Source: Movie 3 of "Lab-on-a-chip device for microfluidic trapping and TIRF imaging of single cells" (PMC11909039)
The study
The authors print microscopic three-dimensional traps on glass coverslips by two-photon polymerization, to hold single yeast cells against the glass in a microfluidic channel for TIRF imaging. They compare trap shapes and dimensions.

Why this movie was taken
It belongs to the tests of trap dimensions. There are no living cells in it: silica beads (5 µm in diameter according to the paper) stand in for cells and are handled with optical tweezers, a focused laser. The images are greyscale transmitted-light-type views without a fluorescent marker. The rectangular structures in rows are the printed traps, and the red dot marks the focal spot of the trapping laser. The movie has three examples with different trap configurations; they appear to be shown one after another, with a changing field of view and black padding around smaller fields. The dimensions used in each example are not given. Scale bar 10 µm. No clock is printed and the frame interval is not stated; many frames are repeats.

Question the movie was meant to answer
How do beads steered by the laser interact with traps of different configurations, and does this differ between the examples?

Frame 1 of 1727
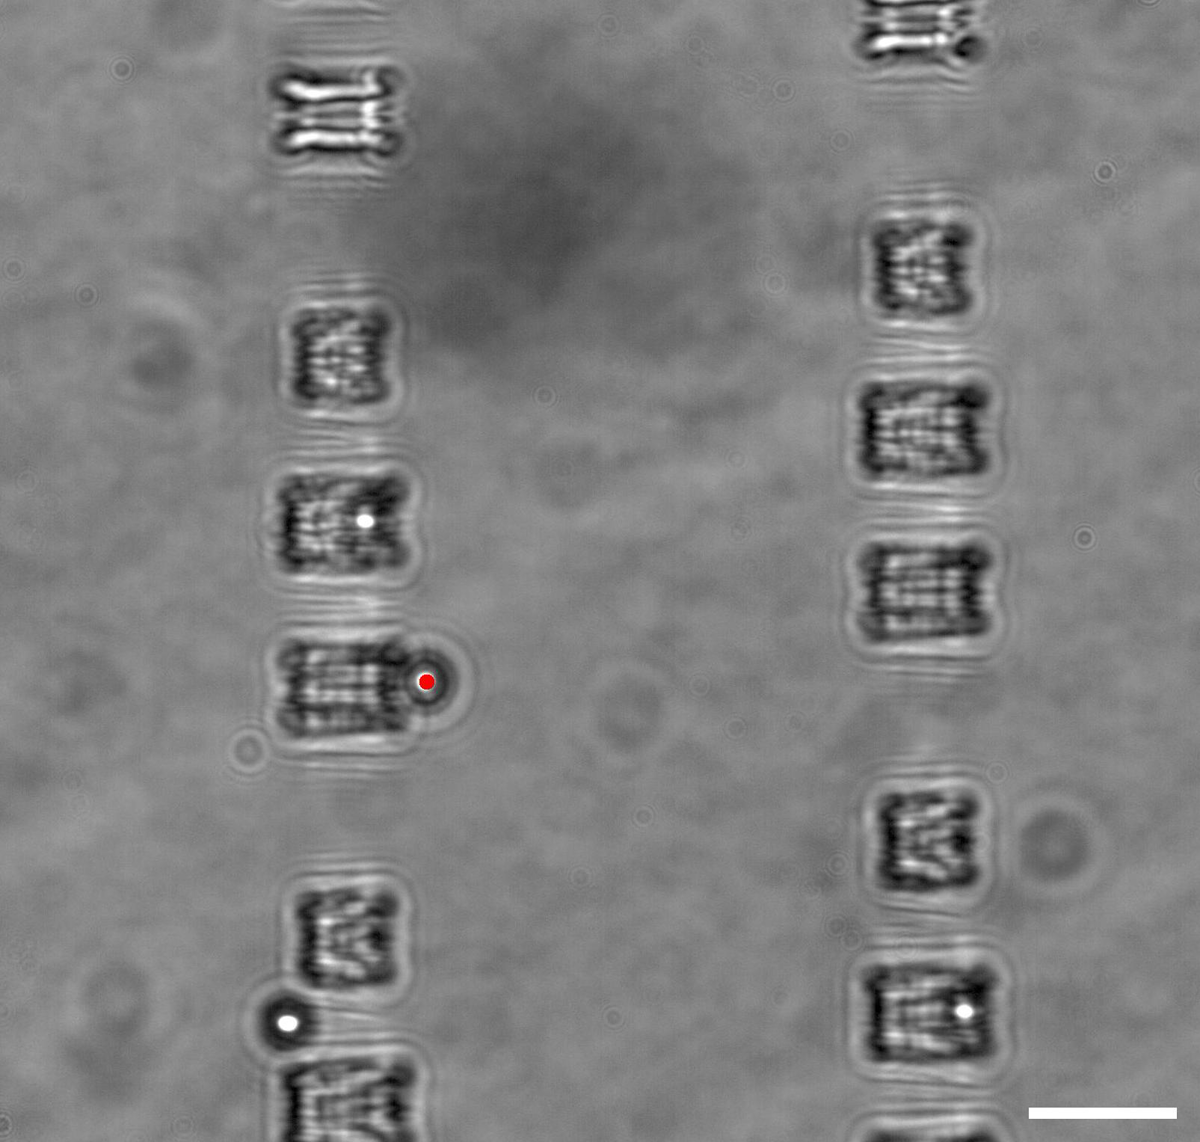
This is a cell-free rehearsal of single-yeast capture. A rigid silica sphere, roughly the size of a budding yeast cell, takes the cell's place, and printed polymer cages on the coverslip are meant to hold it. In the finished device, flow would bring a cell into a cage that keeps it against the glass, within the roughly 100–200 nm reached by TIRF illumination. Here the tweezers do the delivering: silica refracts more strongly than water, so the bead is drawn toward the laser focus with forces typically in the piconewton range and follows it when it moves. The experiment asks whether a cage's opening and interior admit the bead, block it or retain it. A bead cannot deform, grow or bud, so it tests geometry, not cell physiology.

At the start, the steered bead sits at one end of a cage with the laser focus at its centre, overlapping the edge but not inside. This is probably the entrance, though one frame cannot show whether it is going in or out. Two other cages each contain a bright spot like the one a free bead makes by focusing light as a small lens, so they probably already hold beads. Another bead lies outside, between two cages. The cages differ in length, and most look empty.

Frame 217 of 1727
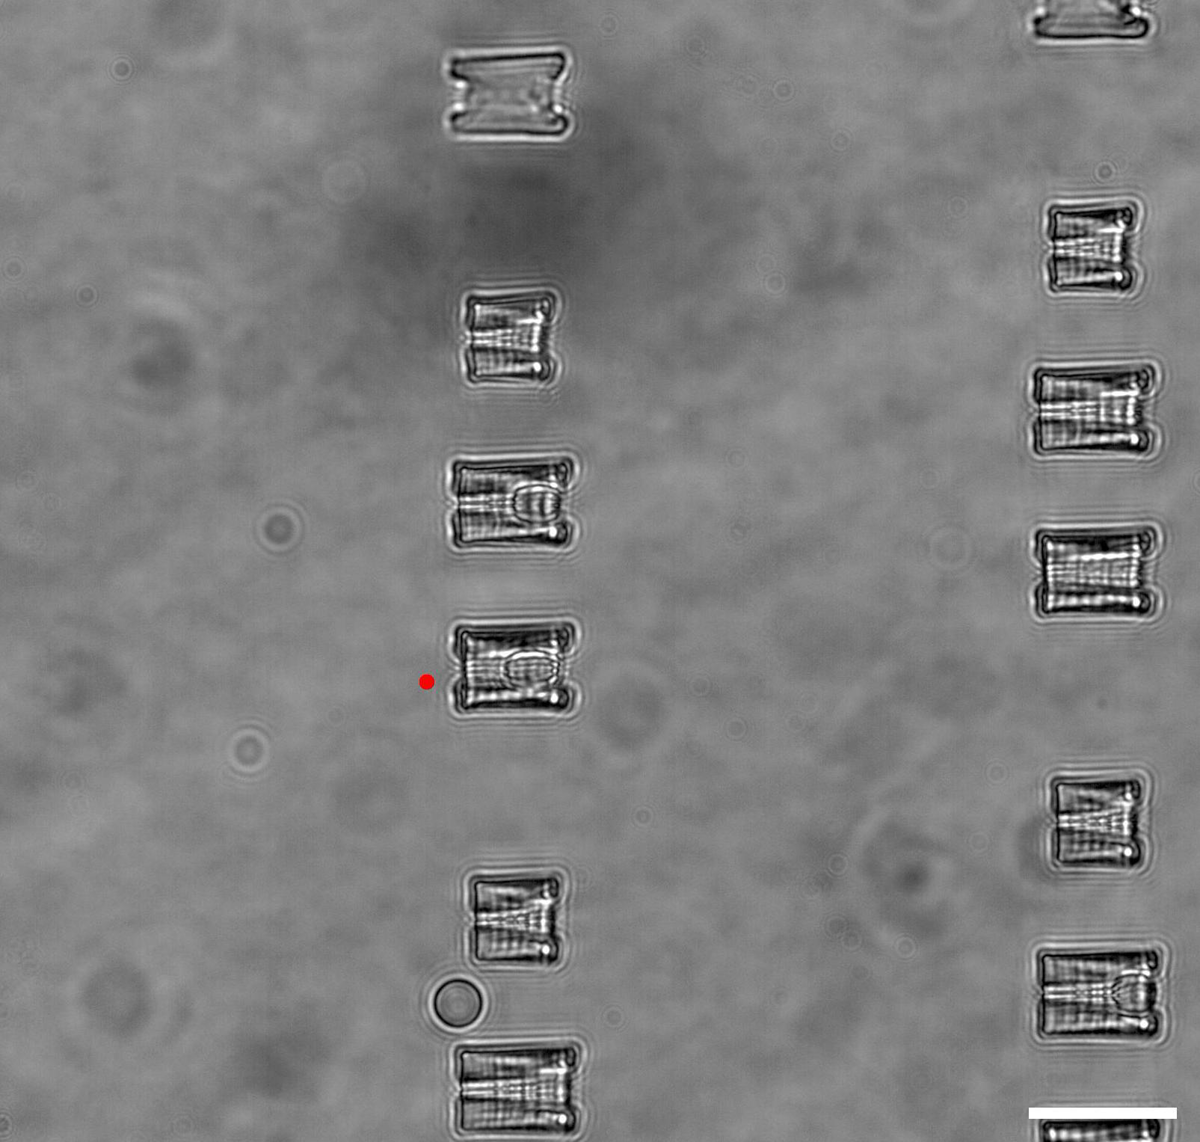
The cage has now admitted the bead and kept it while the laser moved on. The focus stays fixed in view while the coverslip moves, so the cage is carried over the trapped bead. The bead first follows the focus just outside the opening, then lags slightly behind it at the entrance, a sign that the structure is pushing back. It still advances until its centre is nearly 3 µm inside the tips of the mouth, then stops there, short of the far end, while the laser passes beyond that end. This settles the earlier question: it was going in.

Contact with the cage interior probably overcame the optical pull. The cages, now in focus, show internal lines that converge away from the entrance in most of them, but in this cage the inner walls run almost parallel, about 3 µm apart and close to the bead's own width. A snug fit, wall friction or a sloping roof that this view cannot show is therefore more plausible than a sideways funnel. Polymer-induced weakening of the focus, or laser shut-off, could also explain the release. The bead stays in place as the coverslip shifts further, but retention against an outward pull is untested.

Refocusing also resolves bead outlines in the two other cages, confirming they are occupied.

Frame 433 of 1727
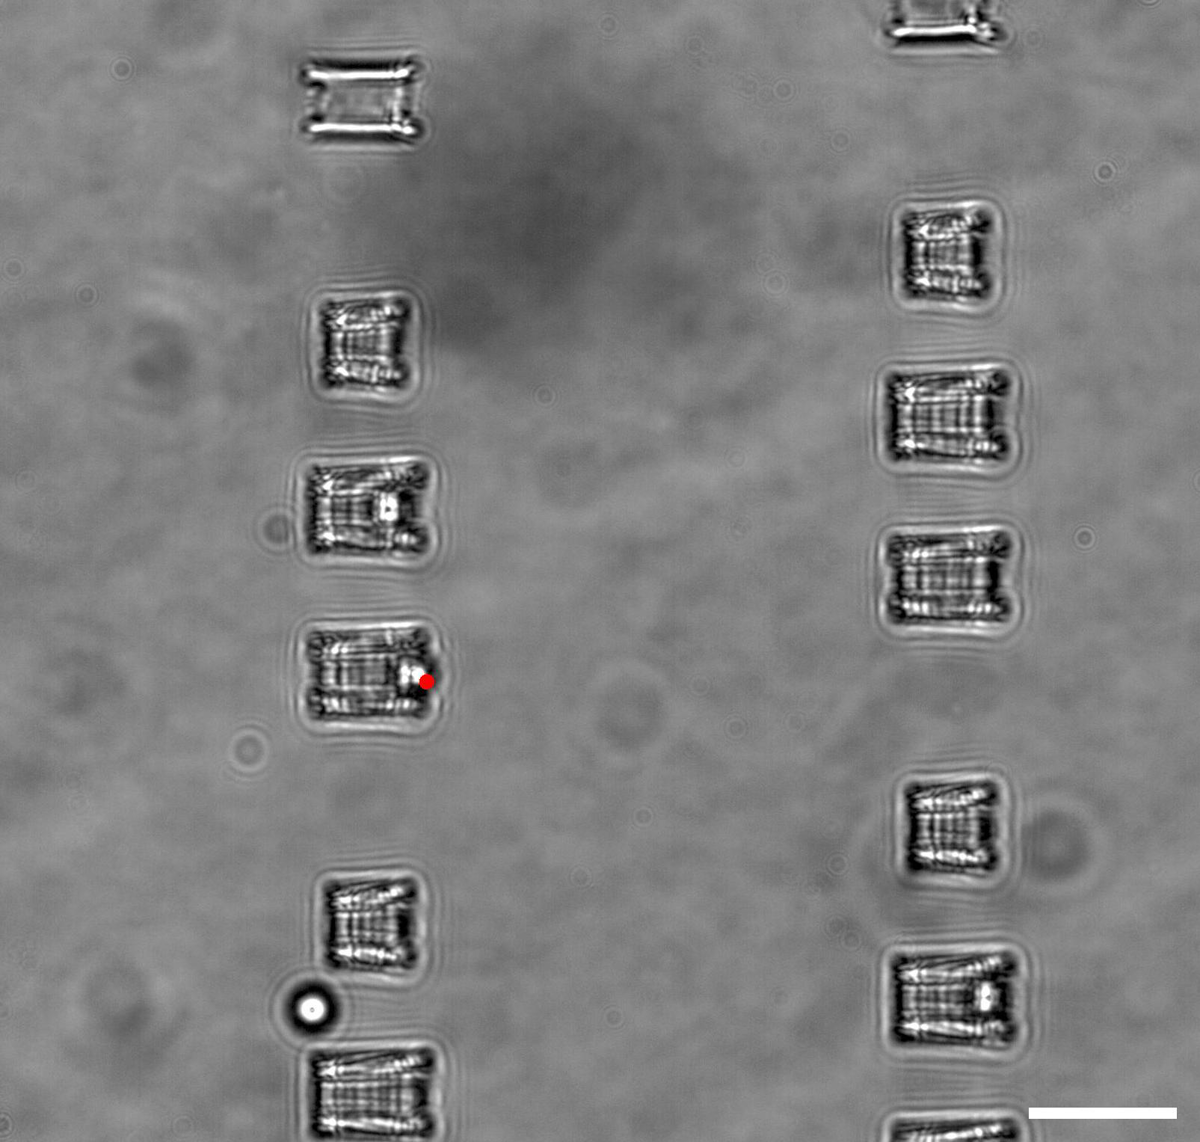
The cage no longer holds the bead firmly: the laser is drawing it back toward the entrance it came in by. The coverslip first carries the cage the other way, so the focus passes from beyond the far end, through the interior, to the mouth. The bead does not follow; its bright spot reappears at about its earlier depth. Only then, with the laser at the mouth and about 2 µm from the bead's centre, does the bead creep outward and then speed up, by roughly 1.5 µm so far, while the bead in the neighbouring cage stays put. That rules out refocusing alone as the cause.

Part of the delay may reflect height: the focal plane shifted on the way here, and if the laser shares that objective, its focus would have come closer to a level where it could grip the bead. Stage and focus were, however, already steady for about ten frames before the bead first moved. A rise in laser power, or slow yielding of friction or adhesion inside the cage, explains the start at least as well, and the movie reports neither power nor force.

The outward pull is therefore now being tested, and tight wedging looks less likely. The bead is still in the mouth, so escape is not yet shown.

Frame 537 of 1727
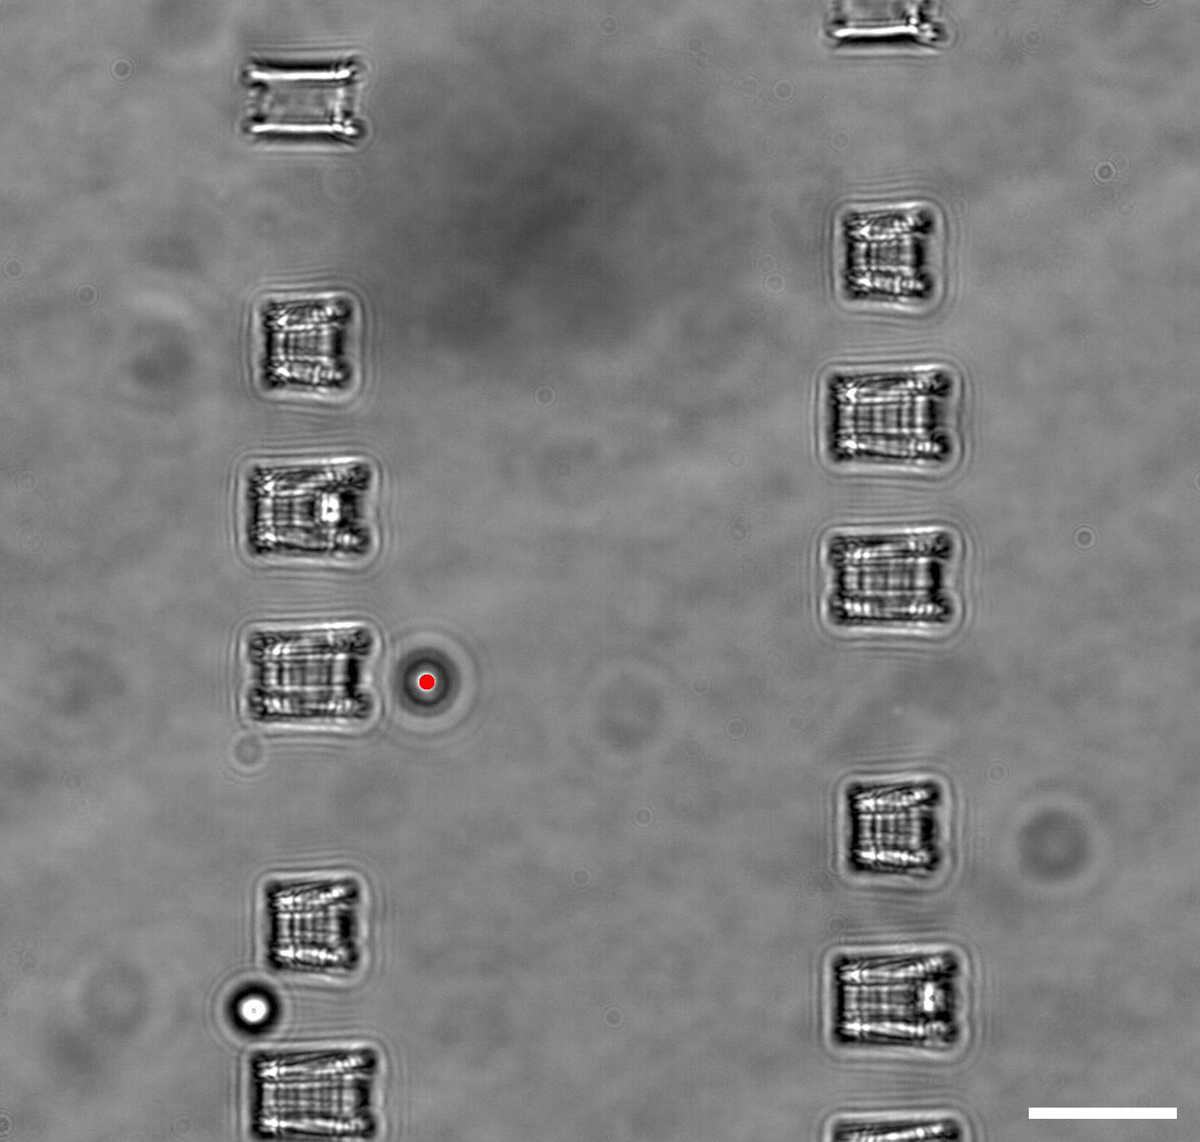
The cage has released the bead: the tweezers have drawn it back out through the mouth it entered by. The coverslip is still at first, yet the bead snaps roughly 1 µm outward onto the laser focus. As it arrives, its bright centre disappears behind the laser marker and its surrounding dark halo broadens within a few frames, while the cages and the bead resting nearby keep their focus. So this bead changed height, most likely lifting off the glass. The coverslip then slides about 4 µm further, leaving the bead centred on the laser and clear of the emptied cage.

This cage therefore holds the bead reversibly, with no latch or wedge strong enough to resist optical pull. Friction or weak adhesion inside may have delayed release, but neither is shown. Beads in the other occupied cages travel with them, but have not been pulled. In the device, continuous inward flow would probably have to keep a cell seated, and such a cage could let it be retrieved.

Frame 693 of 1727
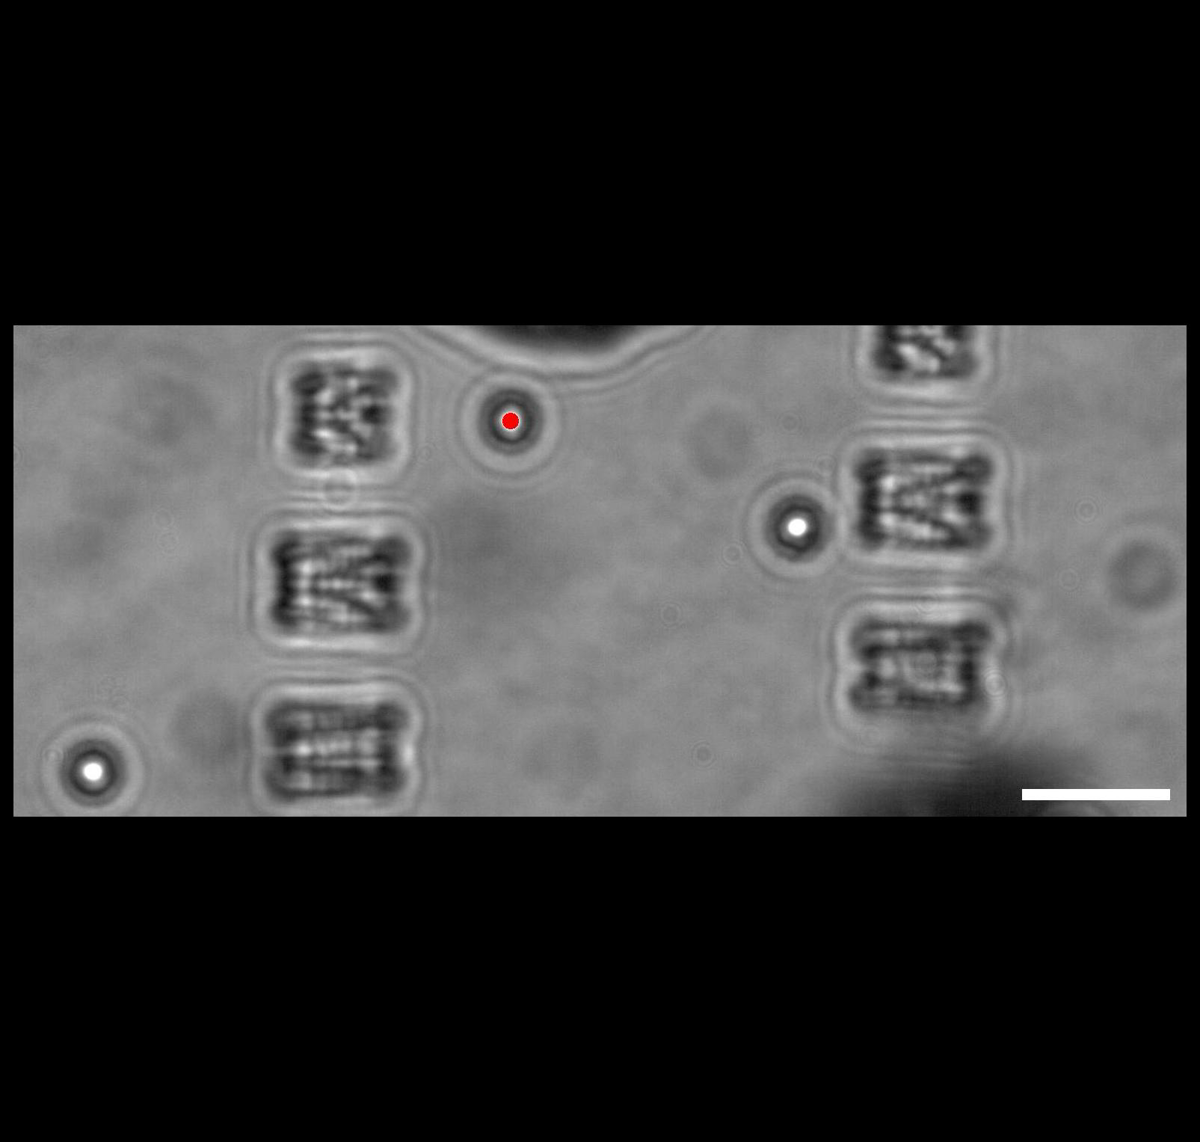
The experiment has moved to its second example, so this is a fresh trial and not a continuation of the release just seen. The tweezers already hold a bead, centred on the laser and lined up with one of the shorter cages, with about 5 µm of open water between them. Apart from the marker hiding its centre, the held bead has nearly the same bright core and dark halo as the two free beads resting nearby. It is therefore probably close to their height, on or just above the glass, unlike the bead lifted out of the first cage.

The variable under test is probably the front opening and the channel behind it; the authors' supplement says they varied the front-opening size to find the smallest that admits a bead. In the cage facing the bead and in some neighbours, internal lines converge more steeply from the facing end than in the first example; others look nearly parallel. A steeper funnel could guide a bead inward but stop it sooner, though the cages are slightly defocused, which makes their inner walls uncertain. No cage clearly contains a bead, and there has been no contact yet, so admission and retention remain untested here.

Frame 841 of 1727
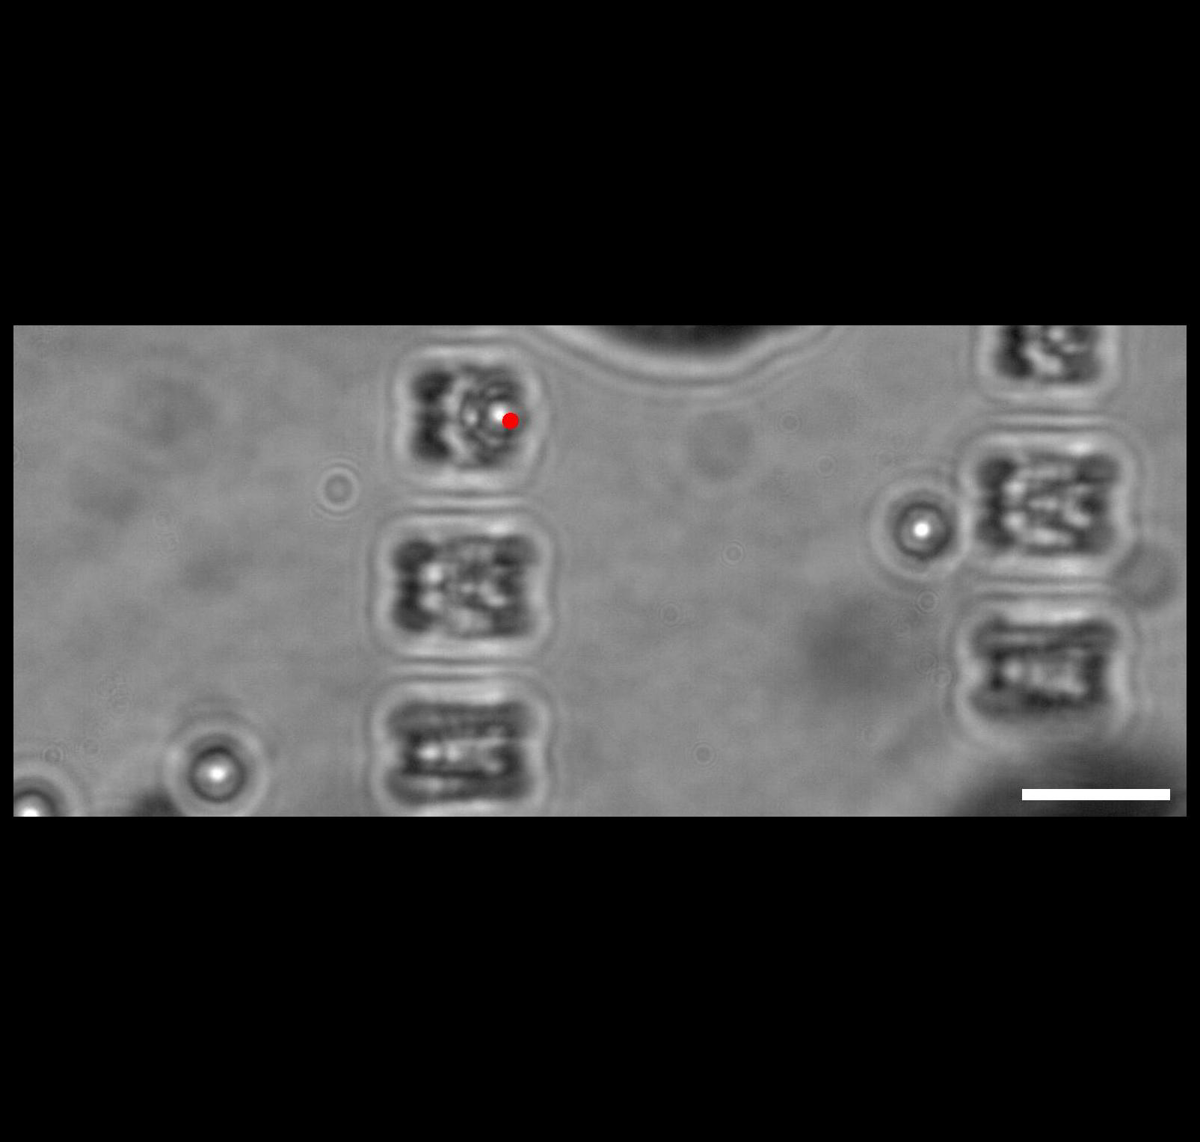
The shorter cage has admitted the bead and stopped it near its mouth. The coverslip carries the cage over the bead, which stays on the laser focus until it overlaps the mouth. It then lags behind, its centre settling about 1 µm inside the mouth, roughly 2 µm on the entrance side of the cage's midpoint, while the laser crosses the interior and passes the far end. That shallow stop supports the steeper-funnel idea: the converging walls probably blocked the rigid sphere.

The laser then sweeps quickly back over the bead to about 8 µm from it, roughly 7 µm beyond the mouth, and the bead stays behind. Its bright spot ends up only 0.2–0.3 µm nearer the opening, too small a shift to call release. The laser next returns to the mouth and rests about 0.8 µm outward of the bead's centre for several frames, and still the bead does not move. Either the cage resists, or the laser is weaker than during loading. Free beads broaden during entry, so the focal plane shifted and the laser may no longer be at its loading height; reduced power is equally possible. Retention remains unproven.

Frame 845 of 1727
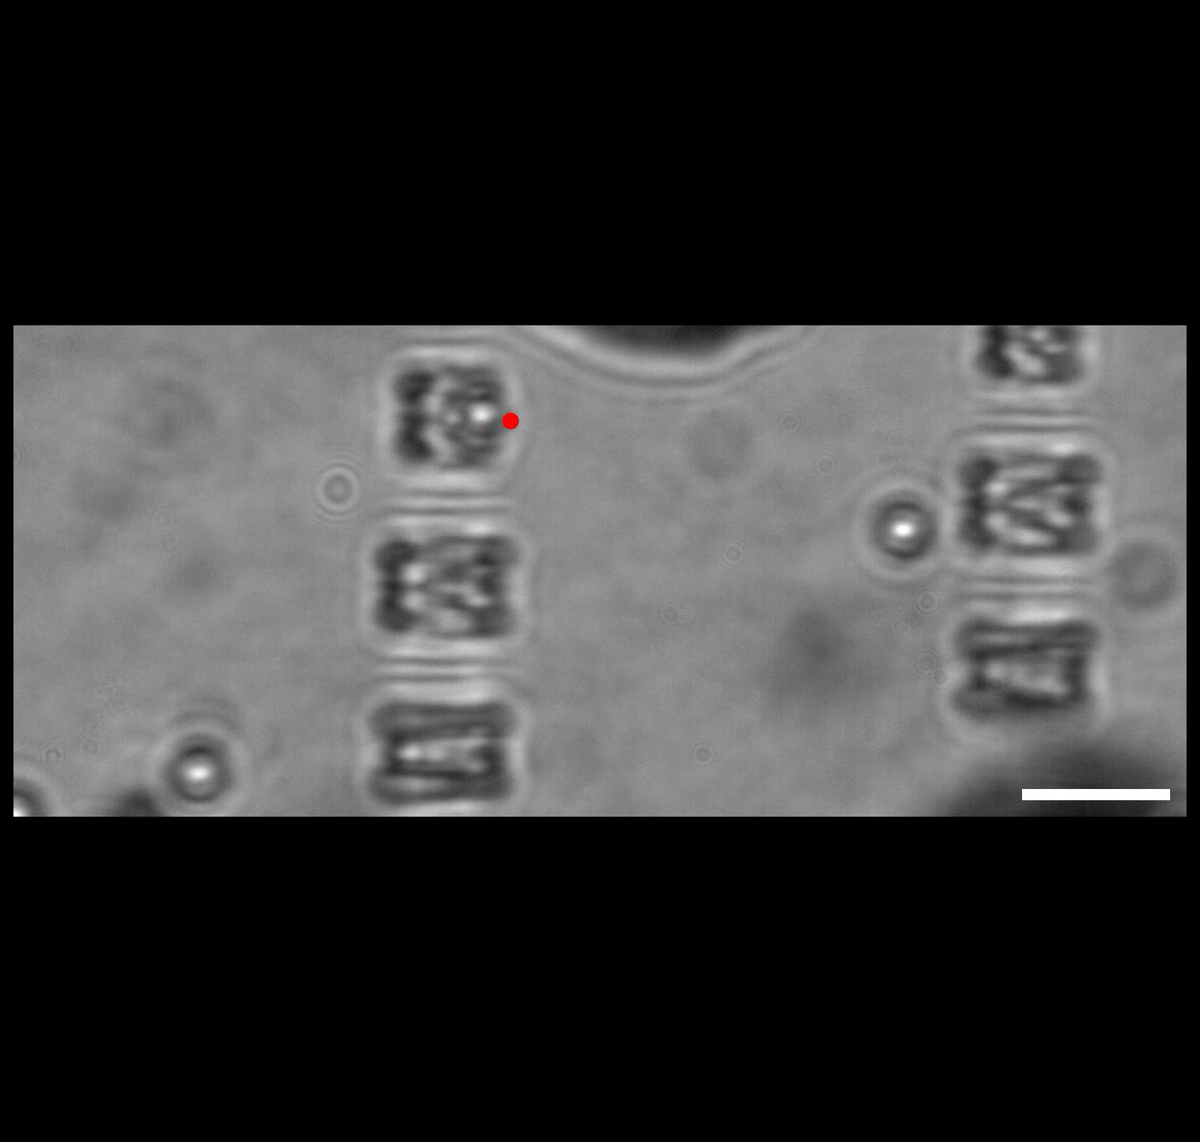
The cage still holds its bead as the tweezers begin a second outward pass. The coverslip carries the cage a little over 1 µm, and the bead's bright spot moves with it by the same amount, keeping its place near the mouth. The laser thus goes from about 0.8 to 2 µm outward of the bead's centre, crossing the bead's edge to sit just outside the opening. A full-strength trap at the bead's height should have pulled hard while it was within the bead's outline, so either the cage resists or the grip is weak.

The cages and beads soften slightly over the same interval, so nothing shows the focal plane returning toward the glass as it did before the first release. The slight outward shift seen earlier has not continued. Retention here still cannot be separated from poor laser coupling or low power.

